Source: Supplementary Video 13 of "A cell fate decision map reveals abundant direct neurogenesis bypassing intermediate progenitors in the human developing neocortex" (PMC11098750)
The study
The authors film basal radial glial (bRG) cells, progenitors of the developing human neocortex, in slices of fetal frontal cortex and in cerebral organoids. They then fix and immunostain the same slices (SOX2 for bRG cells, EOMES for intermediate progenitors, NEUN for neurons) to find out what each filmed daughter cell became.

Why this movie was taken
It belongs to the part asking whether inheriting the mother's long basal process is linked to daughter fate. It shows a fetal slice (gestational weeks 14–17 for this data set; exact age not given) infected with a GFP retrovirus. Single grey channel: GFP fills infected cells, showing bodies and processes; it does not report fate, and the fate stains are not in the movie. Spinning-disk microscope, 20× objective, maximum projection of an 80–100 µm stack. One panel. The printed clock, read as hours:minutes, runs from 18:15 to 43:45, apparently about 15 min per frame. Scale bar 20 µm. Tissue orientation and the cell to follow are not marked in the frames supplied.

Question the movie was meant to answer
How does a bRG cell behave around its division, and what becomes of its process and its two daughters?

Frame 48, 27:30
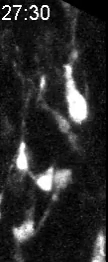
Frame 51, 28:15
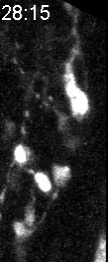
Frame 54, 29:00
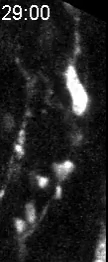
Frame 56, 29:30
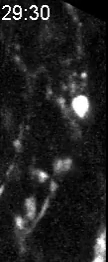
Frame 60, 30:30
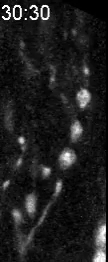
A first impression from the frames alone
The recovered inherited fibre follows a different route from the original. Seen: until 27:45 the fibre rises from the kink into a bright, straight vertical stretch. After this stretch beads and vanishes by 28:15, a faint arch is visible linking the kink to the fibre on the spindle-cell side (28:30-29:30). From 30:00 to 32:30 the upper daughter's fibre runs over this arch into the other fibre. Inference: the daughter may have rerouted or regrown its process along a neighbour's track, switched to an existing side branch, or the later fibre may belong to another cell. This weakens the summary's reading that one fibre beaded and then recovered, and it matters because fibre inheritance is the question.

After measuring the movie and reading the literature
Later fibre uses a link that was already there
In one movie of a human brain stem cell dividing, the bright upper part of the fibre that one daughter seems to inherit breaks up about four hours later, and the daughter is then seen joined to a neighbouring fibre by an arch whose top was already visible in three frames over two hours earlier, so a newly grown route is not shown.

Who owns each fibre cannot be tested here: one colour, a maximum projection, one daughter cell. With that limit, the first reader's observation is partly right.

The cell is the paper's example of a daughter that inherits the basal process, stays SOX2-positive and has a neuronal sister (Fig. 5e). The mother divides at about 24:15. Her fibre reaches a kink and, in projection, continues into a bright vertical rod. The rod shortens from its top, beads at 28:00 and is gone by 28:30. Two neighbours fragment in the same period, the left from 28:00 and the right from 29:15; I infer that they die. From 28:30, clearly at about 30:00, an arch joins the daughter to an upper-left fibre that had earlier run to the left neighbour. By 32:30 she has drawn out along it.

The correction is timing. The top of the arch is already there at 25:15-25:45: 3 of 3 frames pass a control-based test, and the ridge spans all 16 columns between the left fibre and the rod. After the rod is lost it passes in 17 of 20 frames. Between, the evidence is weak: 3 of 8 frames at 26:00-27:45, with a gap at f46-49, and none at 28:00. Continuity is therefore likely, not proven. At 23:45-24:30 no complete link is found, so the arch cannot be called the mother's original fibre. The later limb rises within a few micrometres of the old rod, so the clear change of route is only at the top.

I favour a fork, or two touching fibres, of which the bright arm was lost (45%). The strongest rival is that the rod was never the daughter's (33%). It is brighter than her fibre, once curved toward the right cell and beads with the left one; and in Video 14 a neighbour's bright fibre fragments beside a daughter process that stays visible. Brightness correlations could not assign the rod. True rerouting remains possible (14%): it is helped by the missing link during division and opposed by the link at 25:15.

None of 4 other fetal movies clearly repeats the event. Fig. 5e shows the fibre before and after, has no panel for 27:45-30:00, and carries two time labels that disagree with the movie clock. The text passages read do not discuss it, and Fig. 4 and Ext. Data Fig. 5 show other cells. Thinning, recovery and guided regrowth of such fibres around division are known.

What is left is a caution about one example: the identity of the process is assumed across a gap. It does not bear on the paper's counts.

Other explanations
(a) The rod was another cell's and the daughter's own dim fibre took the arch: about 33% (raised after the checks). For: it is much brighter than the mother's proximal fibre; its top once curved toward the right cell (f1, f28-33); it beads at 28:00, within one frame of the left cell's rounding; Video 14 shows exactly such a bright neighbour fibre fragmenting beside an intact dimmer process. Against: at f13-18 and f43-49 it looks continuous with the mother/daughter fibre and apart from the left fibre. Frame-to-frame brightness does not decide: rod against mother fibre r 0.14, left fibre 0.15, right cell top -0.08, none beyond shifted controls (0.30, 0.57, 0.60).
(b) Real rerouting or regrowth along a neighbour's track: about 14%. For: no complete link at f33-36 and patchy evidence at f42-50; the upper-left arm ran to the left cell before that cell fragmented. Against: link at f39-41 precedes rod loss by over 2 h; no growing tip seen.
(c) The later arch is wholly another cell's and only overlaps the daughter: about 8%. For: a stem from the junction persists downward at f62-70. Against: the arch meets the daughter's apex and she extends along it by 32:30.
Noise or fixed-pattern artefact is excluded for the later arch (17 of 20 frames) and unlikely for f39-41 (3 of 3).

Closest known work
Nearest: PMC5290330 (opened). Human radial glial fibres thin to varicosities in mitosis, are kept by one daughter and thicken again, while the other daughter grows a fibre guided by its sister's; neuroepithelial daughters regrow at a position often distinct from the old one. Same: loss of visibility, recovery, guided regrowth. Left as new: a possible change of arm about 4 h after division in the apparent inheritor, 1 cell. PMC11098750 (source, opened): non-inheriting bRG daughters regrow a process. PMC7467727 (opened): mTOR-inhibited outer radial glia extend and retract extra processes. Others were read only as search abstracts; none described this event.

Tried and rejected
Whole-arch template matching back in time: best fits sat at the search edge and some controls matched bright bodies. A first per-frame link test used 3-frame averages: among even frames f38-50 only f40 exceeded the control 95th percentile (1 of 7), f30 also exceeded it (rod nearby), and f68 after the loss did not; the unaveraged test with fixed pixels removed is used instead. f54 fails outright in it (-2.5) and f61 and f67 also fail. Rod ownership by brightness correlation: null. Ownership by timing of fading: several structures change together, so it cannot assign the rod. Drift: first script failed; the second estimate is influenced by moving cells and used only roughly.

